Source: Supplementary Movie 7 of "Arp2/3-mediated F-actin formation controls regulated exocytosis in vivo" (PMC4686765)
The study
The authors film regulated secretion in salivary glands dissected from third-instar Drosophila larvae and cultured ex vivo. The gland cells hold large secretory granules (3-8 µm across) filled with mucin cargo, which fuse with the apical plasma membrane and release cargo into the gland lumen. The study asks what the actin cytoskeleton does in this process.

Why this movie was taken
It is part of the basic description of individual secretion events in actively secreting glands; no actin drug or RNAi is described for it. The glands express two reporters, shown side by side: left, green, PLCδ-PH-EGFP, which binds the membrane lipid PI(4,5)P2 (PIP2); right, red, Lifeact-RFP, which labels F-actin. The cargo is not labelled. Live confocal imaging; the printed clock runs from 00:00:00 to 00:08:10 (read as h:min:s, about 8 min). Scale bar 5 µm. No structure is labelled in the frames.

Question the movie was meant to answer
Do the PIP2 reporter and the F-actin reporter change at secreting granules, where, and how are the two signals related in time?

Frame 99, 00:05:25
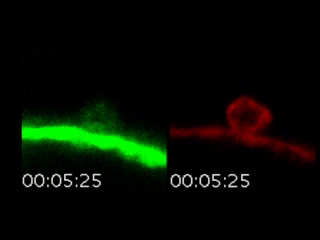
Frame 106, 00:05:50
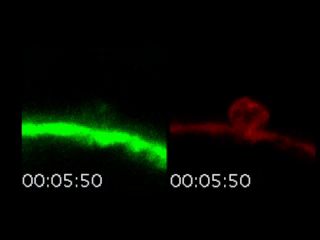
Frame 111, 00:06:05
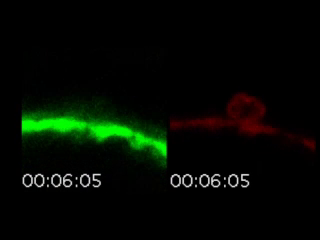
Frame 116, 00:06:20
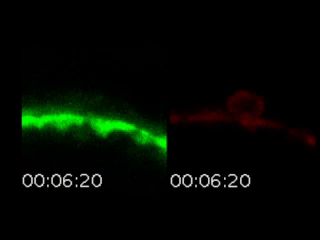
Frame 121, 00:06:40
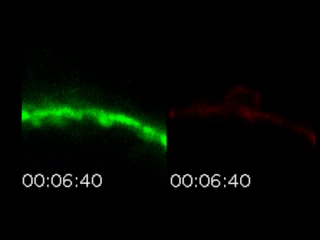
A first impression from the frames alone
Hollow F-actin shell persists for about a minute after its PIP2 is no longer detectable. Seen: PIP2 above the apical membrane falls between about 05:15 and 06:00 with little change in granule width. The F-actin ring stays hollow, dims, and fades at about 2.5-3 µm wide around 07:10-07:20. Inference: PIP2 may start the coat but not be needed to keep it, and the membrane may be retrieved or converted to another lipid while the shell disassembles in place. This differs from simple collapse of the granule into the surface. What fills the hollow is unknown.

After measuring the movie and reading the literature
Actin shell may slightly outlast its PIP2
In the one fly salivary granule that could be followed to the end, the membrane-lipid reporter faded below detection while a dimming actin shell was still visible, but glare and dimming of the whole view mean the lag may be only tens of seconds and a full minute is not shown.

When a glue granule fuses with the apical surface, the PIP2 reporter enters its membrane and an actin coat follows. The question is whether, at the end, the coat outlasts its PIP2.

What speaks against a strong answer comes first. There is one granule (1 of 1 followed to its end), one plane, a saturated green cortex and a growing haze. Red cortex drops about three-fold over the same interval and then recovers. Using only the right flank as background, green never disappears, and a linear background leaves some green until 06:28. In the paper's own earlier traces neither marker consistently falls first: 3 of 6 granules each way, although these stop before the stage studied here.

What is seen is narrower than the first report. Green is still measurable at 06:00 as a small central peak. The shell is about 3.6-3.9 µm wide at 06:00-06:28, ring-like but not empty, and is visible to about 07:08. In a template test that recovers green at 15.9 in f105-108 with every background, f120-124 gives -0.3 to -3.2 when 4.3 would be expected if green tracked actin, with null spread 2.1; actin relative to cortex is still 0.59. A separate strip measurement agrees in direction. The half-loss lag is roughly 15-45 s. After about 06:50 too little green is expected for its absence to mean anything, so the claimed minute is not demonstrated. Late fading of the shell is real in this plane, since it continues as the cortex brightens.

The cause is untested. Conversion of the lipid, retrieval, return through the pore, folding within the coat and loss of detection all remain possible. I favour late-stage crumpling, already described for these vesicles, because green becomes patchy and fills the interior while actin stays a shell. That this green is folded membrane is inference.

The source paper shows late actin remnants after cargo release (Fig. 1d), but not the late order of PIP2 and actin loss. Fig. 2b stops at 150 s. No other listed movie carries the PIP2 reporter. Hollow actin shells recur in Movie 3, where another granule becomes a solid dot; Movies 6 and 8 stop too early.

The nearest opened paper is PMC10501449. What is left as possibly new is only a late lag in a single granule. Kamalesh 2021 was not found and not read. Deciding this needs volumes with unsaturated PIP2, actin and general-membrane markers on the same granules.

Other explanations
A. Detection, focus and haze, with no real difference in timing (about 25%). For: red cortex falls about 3-fold, haze rises, green is dimmer than actin, linear and right-flank backgrounds leave green at f116-119. Against: at f120-124 all three backgrounds give -0.3 to -3.2 against 4.3 expected, null sd 2.1.
B. PIP2 hydrolysed or converted on membrane still lining the shell (about 10%). For: compatible with images. Against: nothing measured favours it over A or crumpling; no other lipid reporter.
C. Membrane retrieved or returned through the pore, leaving an actin basket (about 5% as a separate event). For: in Fig. 1c a Myr-tdTomato remnant at 100 s is gone at 125 s, while in Fig. 1d an actin blob is still there at 300 s. Against: different granules and different zero times.
D. Bleaching: not favoured; both cortex signals recover by f136-f138.

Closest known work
Nearest opened: PMC10501449 (passages): same gland; vesicles gain actomyosin and crumple without integrating, with limited membrane mixing, citing Kamalesh 2021 (searched for three times, not found, not read). Same: residual actomyosin-coated vesicle. Left as possibly new: only the late order of PIP2-reporter and actin loss, from one granule.
PMC10038153 (opened, passages): measures crumpling with Lifeact; no PIP2 loss timing found.
PMC11588341 (opened, passages): PLCγ-PH-GFP marks fused granules; no late loss found.
PMC7348895 (opened, passages): PIP2 as coat trigger, DAG in Xenopus, coats in retrieval; no such lag found.
PMC4359923 (opened, passages): actin depolymerisation in lung-cell coats; no PIP2 comparison found.
PMC12526769 (not opened, abstract opening): PI(4,5)P2-to-PI4P conversion drives fission in chromaffin cells.

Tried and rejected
My first reading of Supplementary Fig. 2b as 'at least three against one' was wrong; enlarged, it is 3 of 6 each way. Pseudo-ROI nulls gave 0-3 positions per frame, so shifted-template nulls were run; they are biased low, and a null for the linear background was not run. An apparent 31 px gap at f77 is a threshold effect on patchy green. A check widths after f97 cut through cortex or haze. A check bumps before f104 are unusable (strip centre on the granule edge). A check widths of 6.8-7.1 µm at f118 and f122 are segmentation merges. An overlay with a 140 px offset was replaced by 149 px.

